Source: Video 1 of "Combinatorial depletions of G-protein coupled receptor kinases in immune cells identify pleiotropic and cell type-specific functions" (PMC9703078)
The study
GRKs phosphorylate activated G-protein coupled receptors, including chemokine receptors. The authors delete one, several or all expressed GRKs in primary mouse neutrophils, T cells, B cells and dendritic cells, and examine cell migration and tissue localization.

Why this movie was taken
It compares dendritic cells grown from bone marrow in GM-CSF and matured with LPS for 24 h. Upper half, cyan: wild type (WT). Lower half, yellow: 3xGrk-/- cells, from Vav-iCre Grk2fl/fl Grk3-/- Grk6fl/fl mice, designed to lack GRK2, GRK3 and GRK6. The colours show dyes that label the cells, not a protein or signalling activity. Cells are loaded into holes in a 0.6% agarose gel, 3 mm from a central hole with the chemokine CCL19, ligand of the receptor CCR7, and can move out under the gel. The loading holes appear to be at the left, so the CCL19 source is presumably to the right; neither is labelled. Live spinning-disk confocal microscopy, 10x objective. Printed clock, apparently h:min, 0:00 to 11:59. No scale bar is visible in the frames seen.

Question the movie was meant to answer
How do WT and 3xGrk-/- dendritic cells move over 12 h in a CCL19 gradient, and do they differ?

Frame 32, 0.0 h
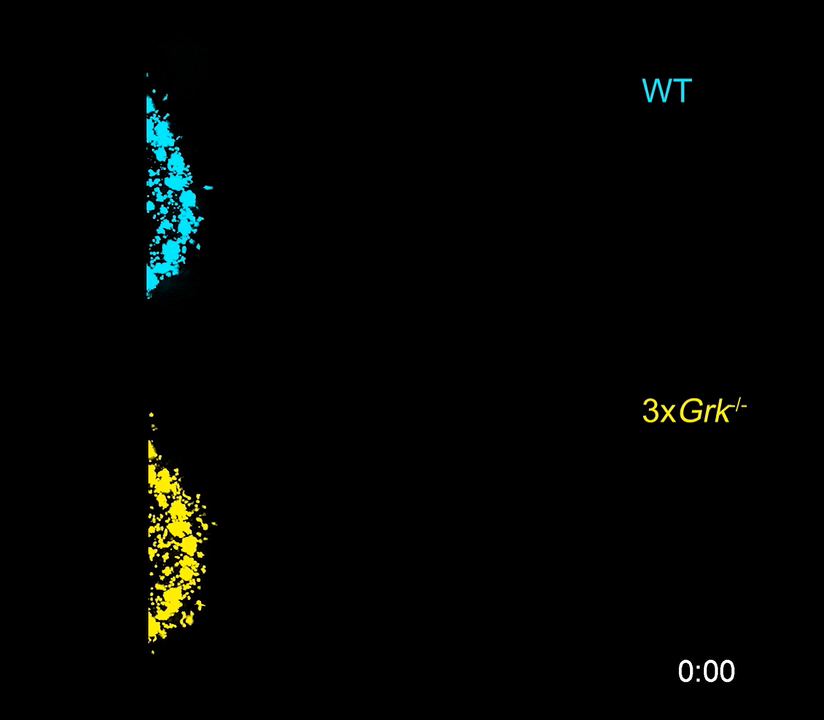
Mature dendritic cells carry antigen from tissue to lymph nodes by following CCR7 ligands such as CCL19. LPS maturation is known to raise CCR7, which couples to Gi and steers actin assembly toward the source; under agarose, cells squeeze along largely by actin flow and myosin-driven contraction. GRKs phosphorylate ligand-bound CCR7, recruiting arrestins that uncouple and often internalize it. That should keep cells sensitive to a rising gradient, though GRK-arrestin complexes may also signal in their own right. Removing GRK2, GRK3 and GRK6 therefore tests whether migration needs this brake, or whether persistent signalling blurs direction or alters speed.

At 0:00 both populations are still essentially in their loading area, many cells gathered in clumps, as mature dendritic cells commonly are, and the gel toward the presumed CCL19 source is almost empty. One elongated WT cell lies just beyond the edge, and a few mutant cells also sit at or slightly past theirs, so some may already have crawled under the gel; one frame cannot show it. The clumps match closely between genotypes, so both probably share one hole, shown as separate dye channels, and would meet the same gradient. Neither genotype has a clear head start.

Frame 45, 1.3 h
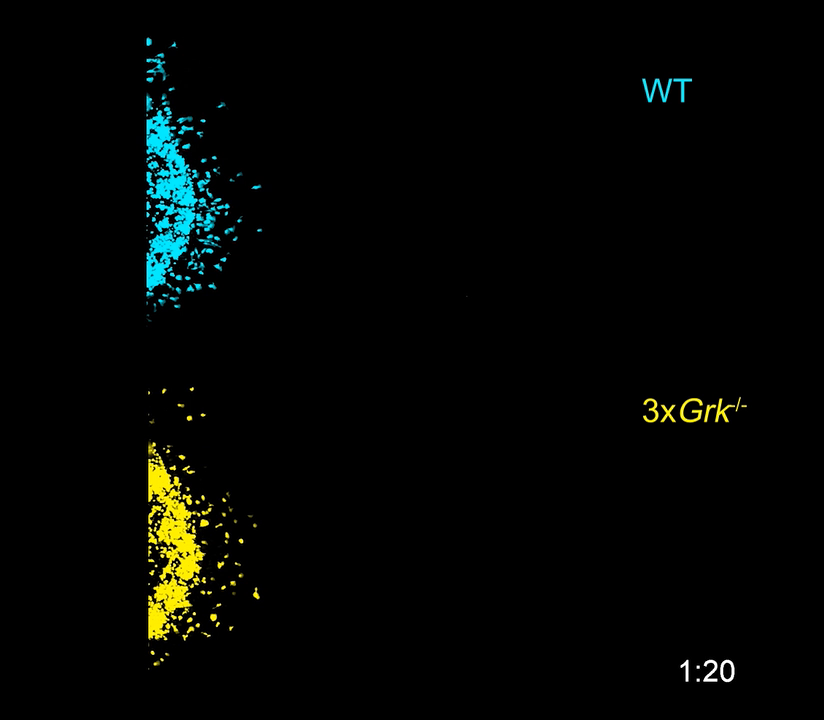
Both genotypes have left the loading hole and are crawling under the agarose, so losing GRK2, GRK3 and GRK6 does not block entry into confinement or early advance. Clumps loosen into smaller groups as single cells peel off, slowly at first and mostly after 0:40. Cells had to detach and squeeze under the gel, while CCL19 was probably still diffusing in; these frames cannot separate those delays.

The lone WT cell was indeed already migrating, but covers about two thirds of its advance in the first 40 min. It leads until about 1:10, when a second WT cell that set out from the hole's edge draws level and by 1:20 is slightly ahead.

The furthest mutant cells reach about as far as the furthest WT cells, so the brake on CCR7 is not yet visibly limiting. Mutants emerge at least as readily as WT cells up to 0:40; by 1:20 the WT fringe covers clearly more area, though unequal loading could contribute. The emerged cells of both genotypes are about equally elongated, so no polarity defect shows yet. Some cells of both genotypes also spread sideways, so early dispersal is not purely gradient-directed.

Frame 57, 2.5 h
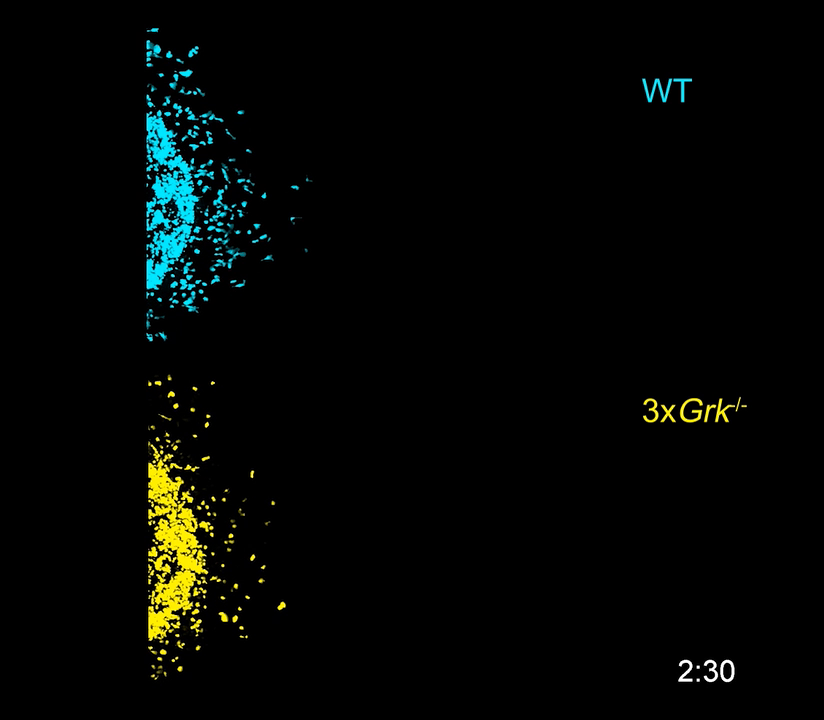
WT dendritic cells are now pulling ahead, the first sign that losing the GRKs slows net advance. From roughly level fronts at 1:20, the furthest WT cells gained about twice the distance of the furthest mutants by 2:30, at a fairly steady pace and still far from the presumed source. The lone WT cell has been overtaken, so it no longer leads; individual speeds differ within a genotype.

WT recruitment also continues: a broad fringe, many of its cells elongated toward the source, fills the gel outside the still-packed hole. Mutants add few cells to their forward fringe and often stay compact, yet they keep dispersing sideways, which argues against general immobility.

In other systems CCL19 strongly drives GRK-dependent CCR7 phosphorylation and arrestin recruitment. Without it, prolonged Gi signalling probably makes the cell's front harder to stabilize as CCL19 rises. Slower crawling or delayed exit could look the same here.

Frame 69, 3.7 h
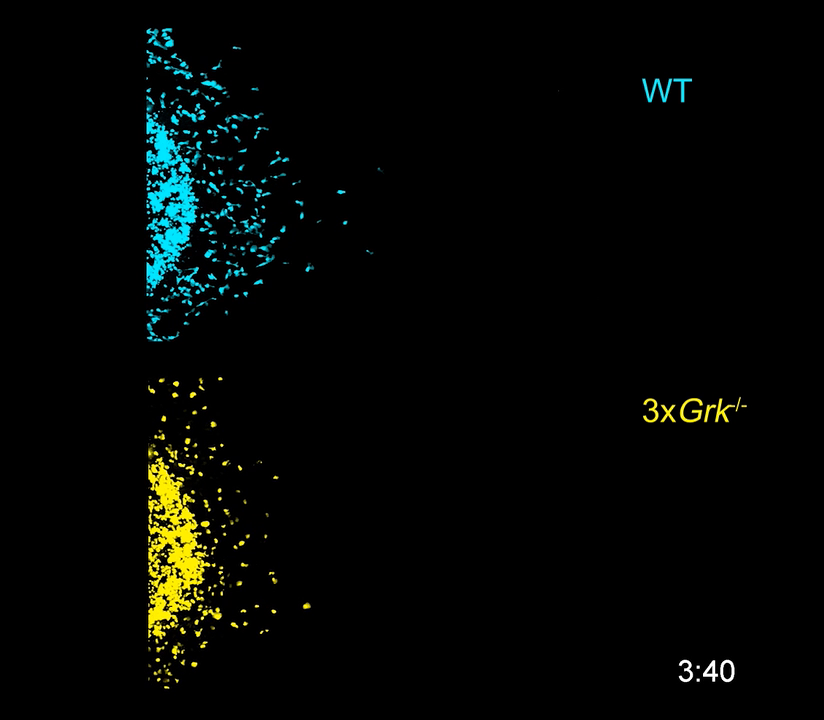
WT cells already under the agarose keep advancing toward the presumed source while the mutant front barely extends, so late departure alone no longer explains the gap. The two leading WT cells can be followed throughout on fairly straight, steady paths, and each gains between two and three times the distance of the leading mutant. That mutant creeps forward steadily but has little company: the next furthest mutants hardly gain.

Behind the WT scouts, the fringe widens and fills with elongated cells, many pointing forward, as recruitment continues; it also spreads sideways. Most emerged mutants remain compact, and although more scatter around the hole, few convert this into forward progress. They are not immobile: at the same distance from the hole, a typical mutant covers about 60% of a WT cell's ground in ten minutes, so slower crawling is part of the gap. Weak polarization, probably because unquenched CCR7 signalling blunts the front-rear contrast, could cause both the compact shape and the low speed. A primary defect in actin flow or contraction, or poor gradient sensing, remains possible.

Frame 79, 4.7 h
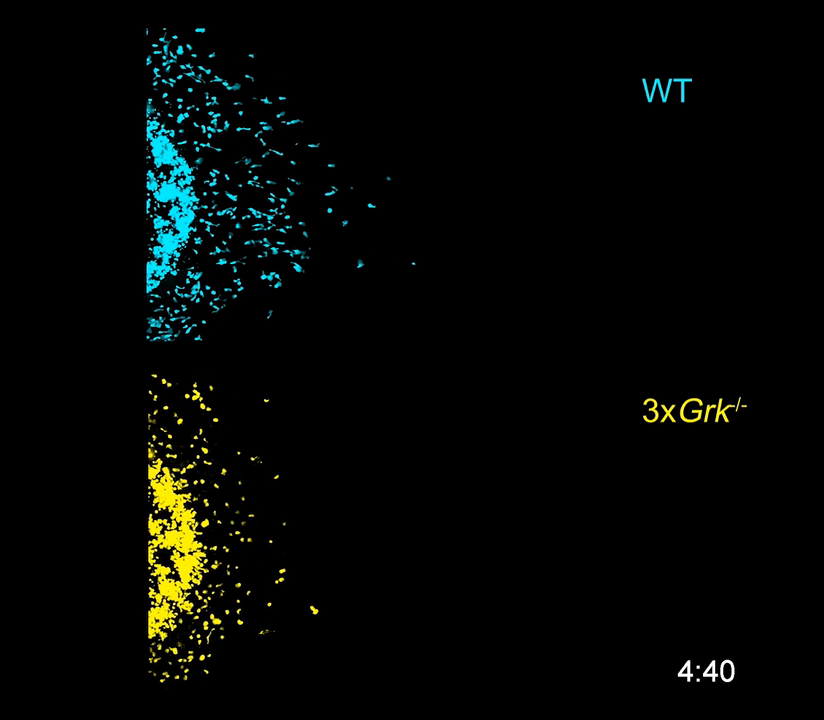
The WT dendritic cells keep migrating up the presumed gradient as a broad front, while the mutant front makes little net progress. The dense WT fringe gains about three times the distance of the furthest mutants, and its elongated cells mostly point toward the source. WT scouts differ sharply. One leader and a cell that was well behind it cover about six times the leading mutant's net gain, but the other former leader stops after 3:50 and another scout barely moves, so the shared steady advance I described earlier has ended. WT cells can stall too; far more of the mutants do. The leading mutant shifts back and forth with only a small gain.

In other work, CCR7 endocytosis lets dendritic cells remove CCL19 and sharpen their own gradient. If the genotypes share this hole, the mutants would meet that gradient too, so their stalling probably reflects a defect within each cell, such as failure to sustain polarity.

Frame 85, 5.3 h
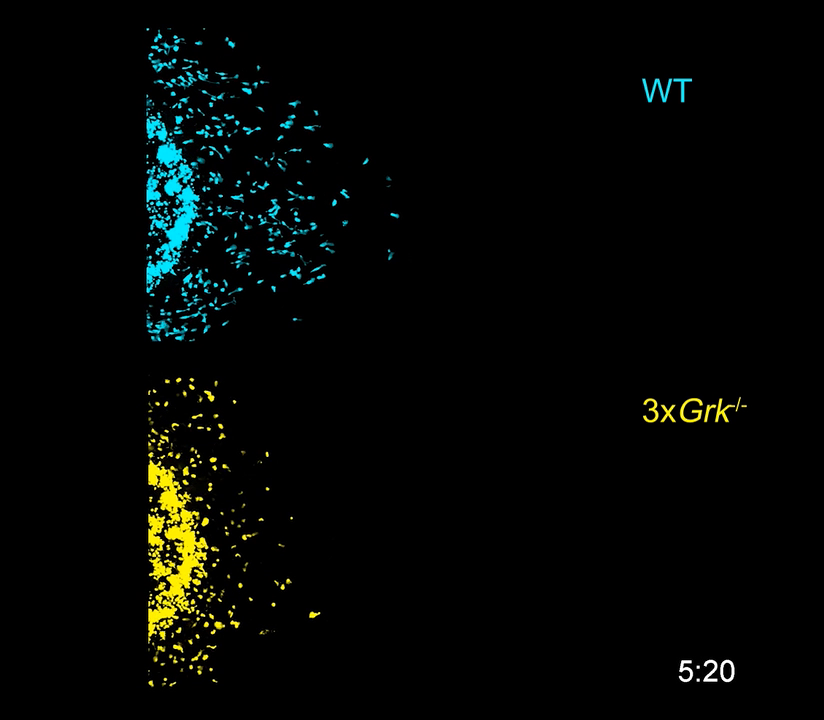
WT dendritic cells keep moving up the presumed gradient as a broad front, even as their leader turns round. It backtracks steadily until about 5:10, while the scout behind keeps advancing, and by 5:20 the two are close together or touching. Several other WT scouts gain ground, and two do not move at all; one of these is the former leader that stopped after 3:50, so it may be firmly stuck or dying. Progress thus rests on a population bias: the dense fringe, with many cells still elongated forward, advances while individuals stall or reverse. The turning leader may have repolarized at random or responded to a local cue.

The mutant front again makes almost no net progress, and its leader only shifts and changes shape. One mutant well beyond the hole, however, travels back toward it about as far as WT scouts advance, so GRK loss does not abolish sustained crawling. It is an exception: at the same distance from the hole, mutants typically cover less than half the ground of WT cells in ten minutes. Slow crawling therefore contributes, and poor directional control probably adds to it.

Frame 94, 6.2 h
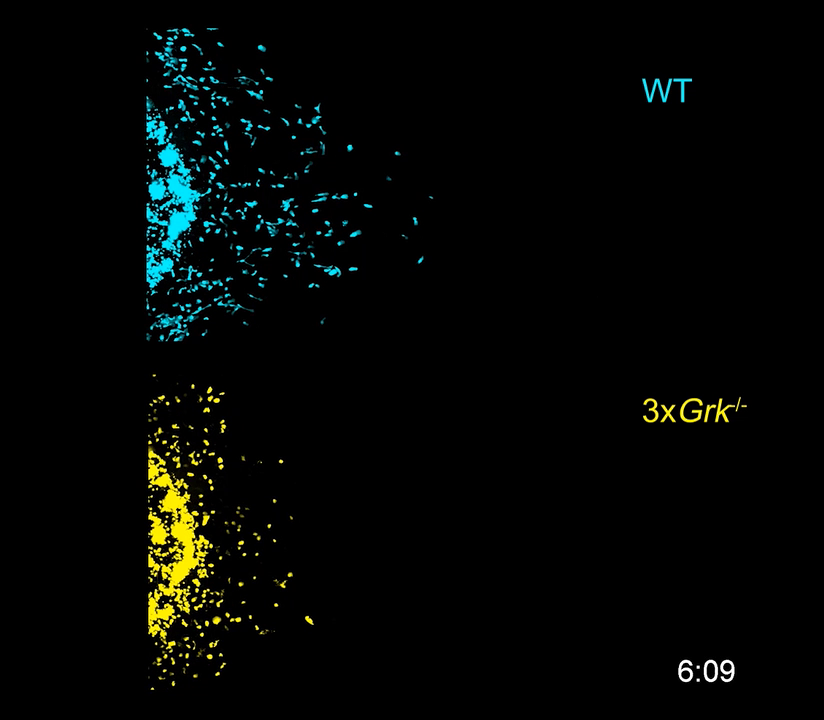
WT dendritic cells keep migrating up the presumed gradient, while the mutant front again gains almost nothing. The two WT scouts that met near 5:20 separate. The former leader, recognizable as the smaller and fainter, slips sideways and back until about 5:50, then climbs again; its partner climbs nearly throughout. Another faint scout, which passed close beside the scout stationary since 3:50, takes the lead, pausing only around 5:50-6:00. Two other scouts gain ground steadily. WT cells thus seem able to resume direction after interruptions, although a few never move again.

The centre of the dense WT fringe now outpaces its upper flank, with several elongated cells in single file. They may share a path or simply follow the same cue.

The leading mutant backs up until about 5:50, then recovers only part of the loss. Another mutant advances modestly, and most others show little net gain. Mutants at the same distance as WT cells still take shorter steps, by about a third, and those steps are less often forward, so both speed and direction appear reduced. On the upper flank many mutants line up along a rather straight front that has crept outward with them, so it is probably the edge of the cell group rather than an image border.

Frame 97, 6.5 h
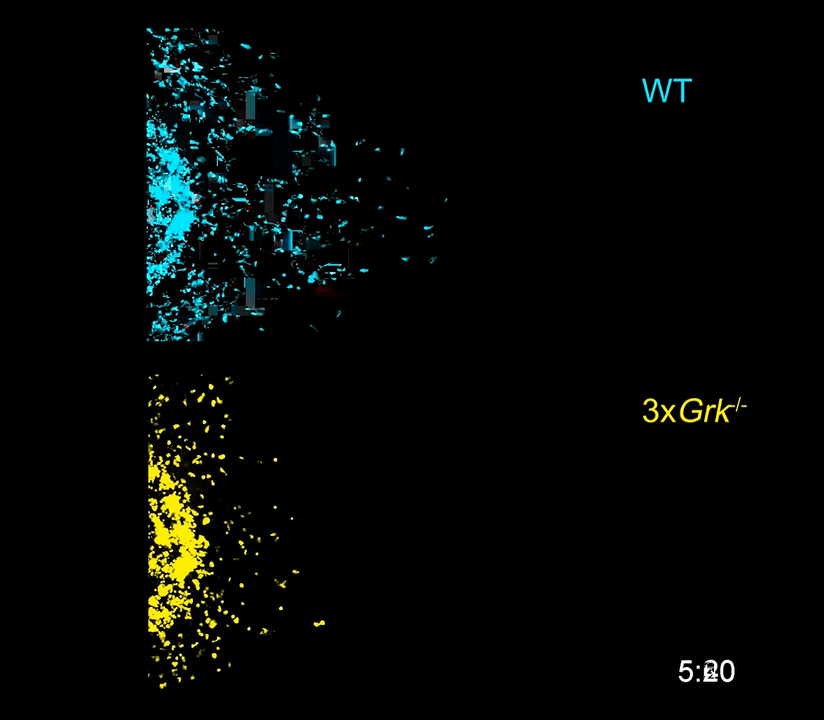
WT dendritic cells go on creeping toward the presumed CCL19 source up to 6:19, with no sign of a new phase. Over those ten minutes the WT leader and several scouts gain a little ground. One scout that had lagged moves up beside its neighbour, and another barely shifts, so individual cells still alternate between advance and pause. The leading mutant changes shape with almost no net gain, and the cells behind it show only small shifts in either direction. This continues the earlier contrast in net progress, but is too brief to separate poor directional persistence from slow crawling.

The latest frame mixes image data from different times, as its overprinted clock and block errors show. The apparent fragmentation of WT cells and the forward jump of the leading mutant therefore cannot be read as biology; judging whether that mutant has resumed its advance needs an intact later frame.

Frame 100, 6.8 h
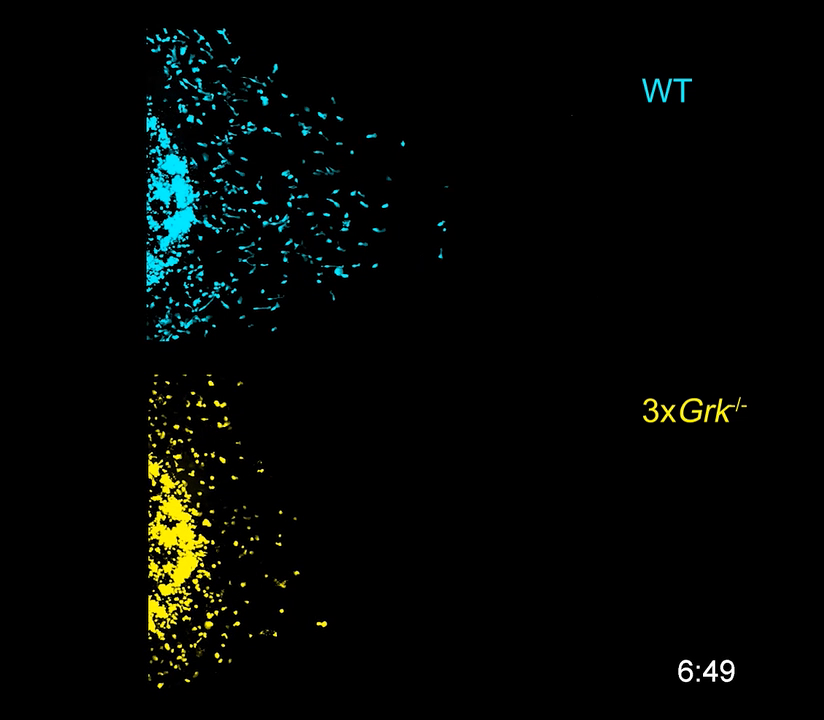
WT dendritic cells keep moving up the presumed CCL19 gradient. In the ten minutes to 6:49, several cells at the tip of the dense fringe make clear gains, while the three leading scouts, now almost level, gain slightly less. A scout on the upper flank barely moves. WT cells are intact and mostly elongated again, confirming that their earlier fragmentation was an artefact.

The leading mutant moves too, gaining at least as much ground as the WT fringe over this short step. Another mutant crawls back toward the hole about as far, and most others ahead of the hole hardly shift. Cells lacking the three GRKs can therefore still make WT-sized steps, but few do. Their typical step around this time is about a quarter shorter than that of WT cells the same distance out, and the difference is larger between the two fronts. Uncurbed CCR7 signalling could slow cells by destabilizing their front, but rare or short crawling bouts from another cause would look the same.

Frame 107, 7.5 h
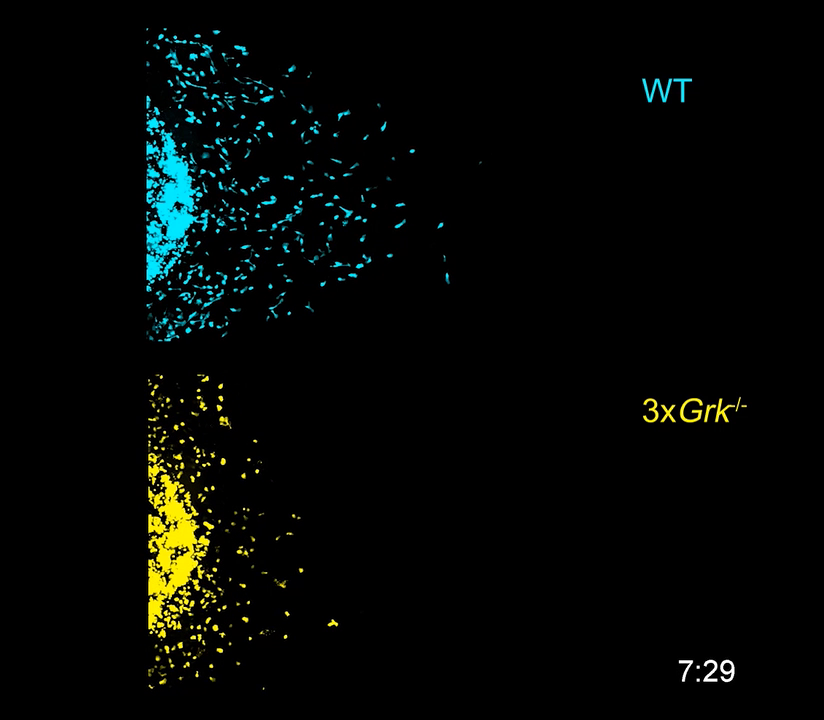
WT dendritic cells keep advancing, and the fringe's upper flank now catches up with its centre: two or three cells there gain about twice the ground of the central tip, so the central lead I noted earlier was not a lasting advantage of that path. Scouts diverge. A faint WT cell, about level with the others at 6:49, takes a clear lead, making most of its gain by 7:19 and then slowing. One neighbour stays put, while two others crawl mainly sideways. These WT cells still move but lose forward direction, perhaps because CCL19 is locally too shallow to bias them; a random turn would look the same.

The leading mutant again creeps forward, by roughly half to two thirds the gain of the central WT fringe, and outdoes the stalled and sideways WT scouts. The mutants behind it gain only slightly and mostly remain compact. GRK loss therefore reduces how many cells make sustained progress rather than stopping advance, though slow crawling and poor direction remain entangled.

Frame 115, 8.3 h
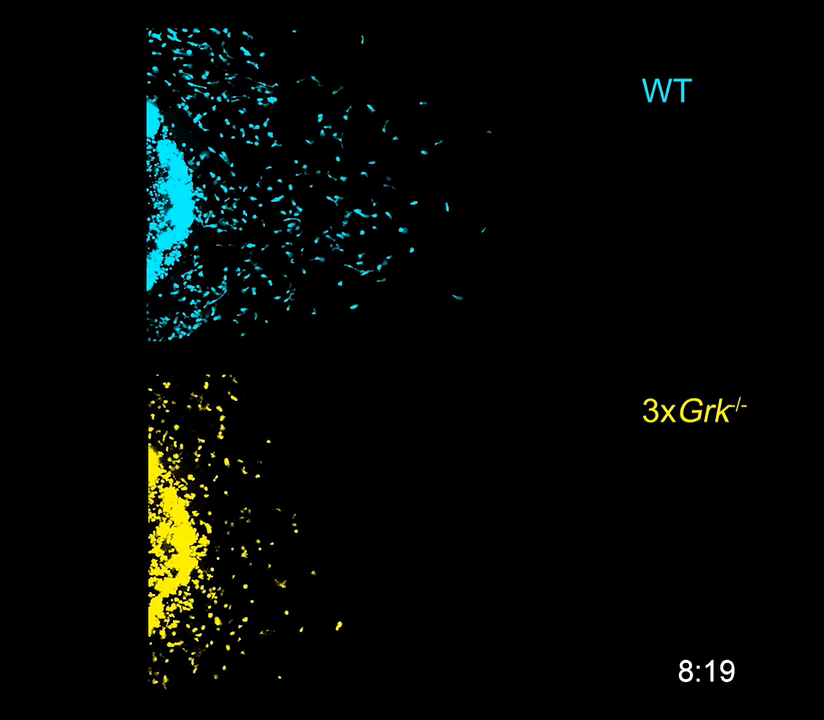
WT dendritic cells at the front swap places again, because none keeps its direction for long. The faint leader climbs until about 7:59, partly sideways, then backs up and loses over half of that gain. Meanwhile a scout behind it, one of the group that had stalled or turned sideways, crawls forward steadily and nearly draws level. Lost direction can therefore be regained, so the CCL19 cue probably still reaches these cells. Two other scouts move mainly sideways, in opposite directions.

In the fringe, the upper flank still outpaces the centre: its fastest cells gain about as much as the climbing scout, while central-tip cells gain half that or less, and one stalls.

The leading mutant adds little, but at least three mutants behind it creep forward about as far as the slower WT tip cells. I would now call the mutant fringe slow rather than stalled: at the same distance from the hole its cells step little more than half as far as WT cells, though about as often forward. Slower crawling explains the lack of long runs here at least as well as poorly kept direction.

Inside the hole, the packed cells of both genotypes close up into a denser sheet.

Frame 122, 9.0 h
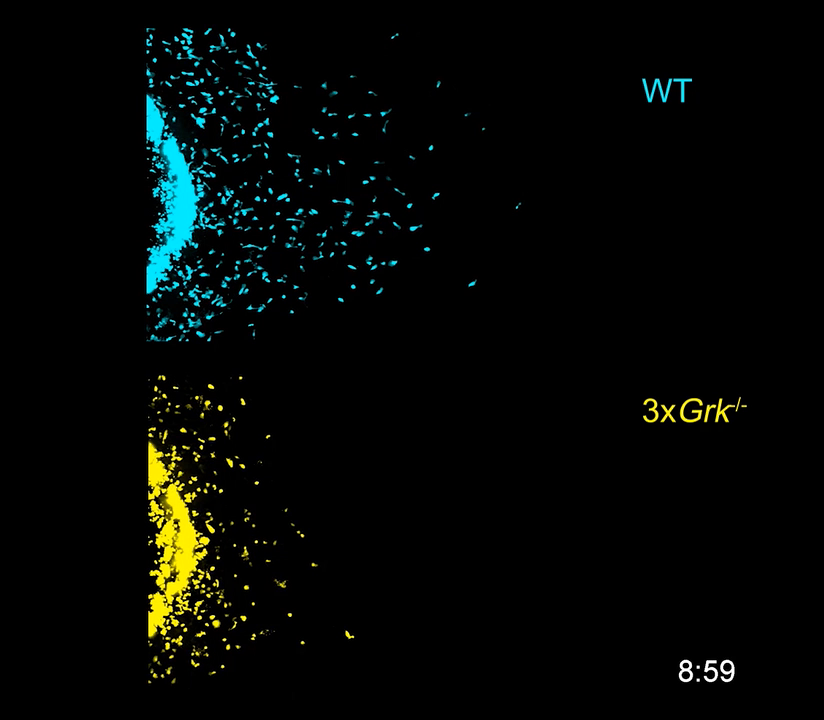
WT dendritic cells keep ascending the presumed CCL19 gradient, and the scout that had regained direction now leads after a steady 40-minute climb. The former leader backs up until about 8:39, then recovers part of the loss. A second scout climbs almost as far as the new leader, while one neighbour turns sideways and slips back. Several central-tip cells gain a little under half the new leader's advance, so long runs still belong to a changing minority.

The leading mutant gains about as much as slower WT tip cells, mostly late, while also moving sideways. Two mutants just behind it travel almost entirely sideways, one about as far as WT tip cells move forward. Such cells crawl appreciably without gaining ground, but near the hole WT cells wander just as much; what sets most mutants apart is how little they move at all.

Inside the hole, the packed cells of both genotypes start to leave its inner part and thicken at the rim facing the gel, the WT cells faster. Chemotaxis up to the gel edge or a passive shift of the whole mass could do this.

WT cells on the upper flank also line up along a straight front, further out than the mutants' one. No single image border fits both.

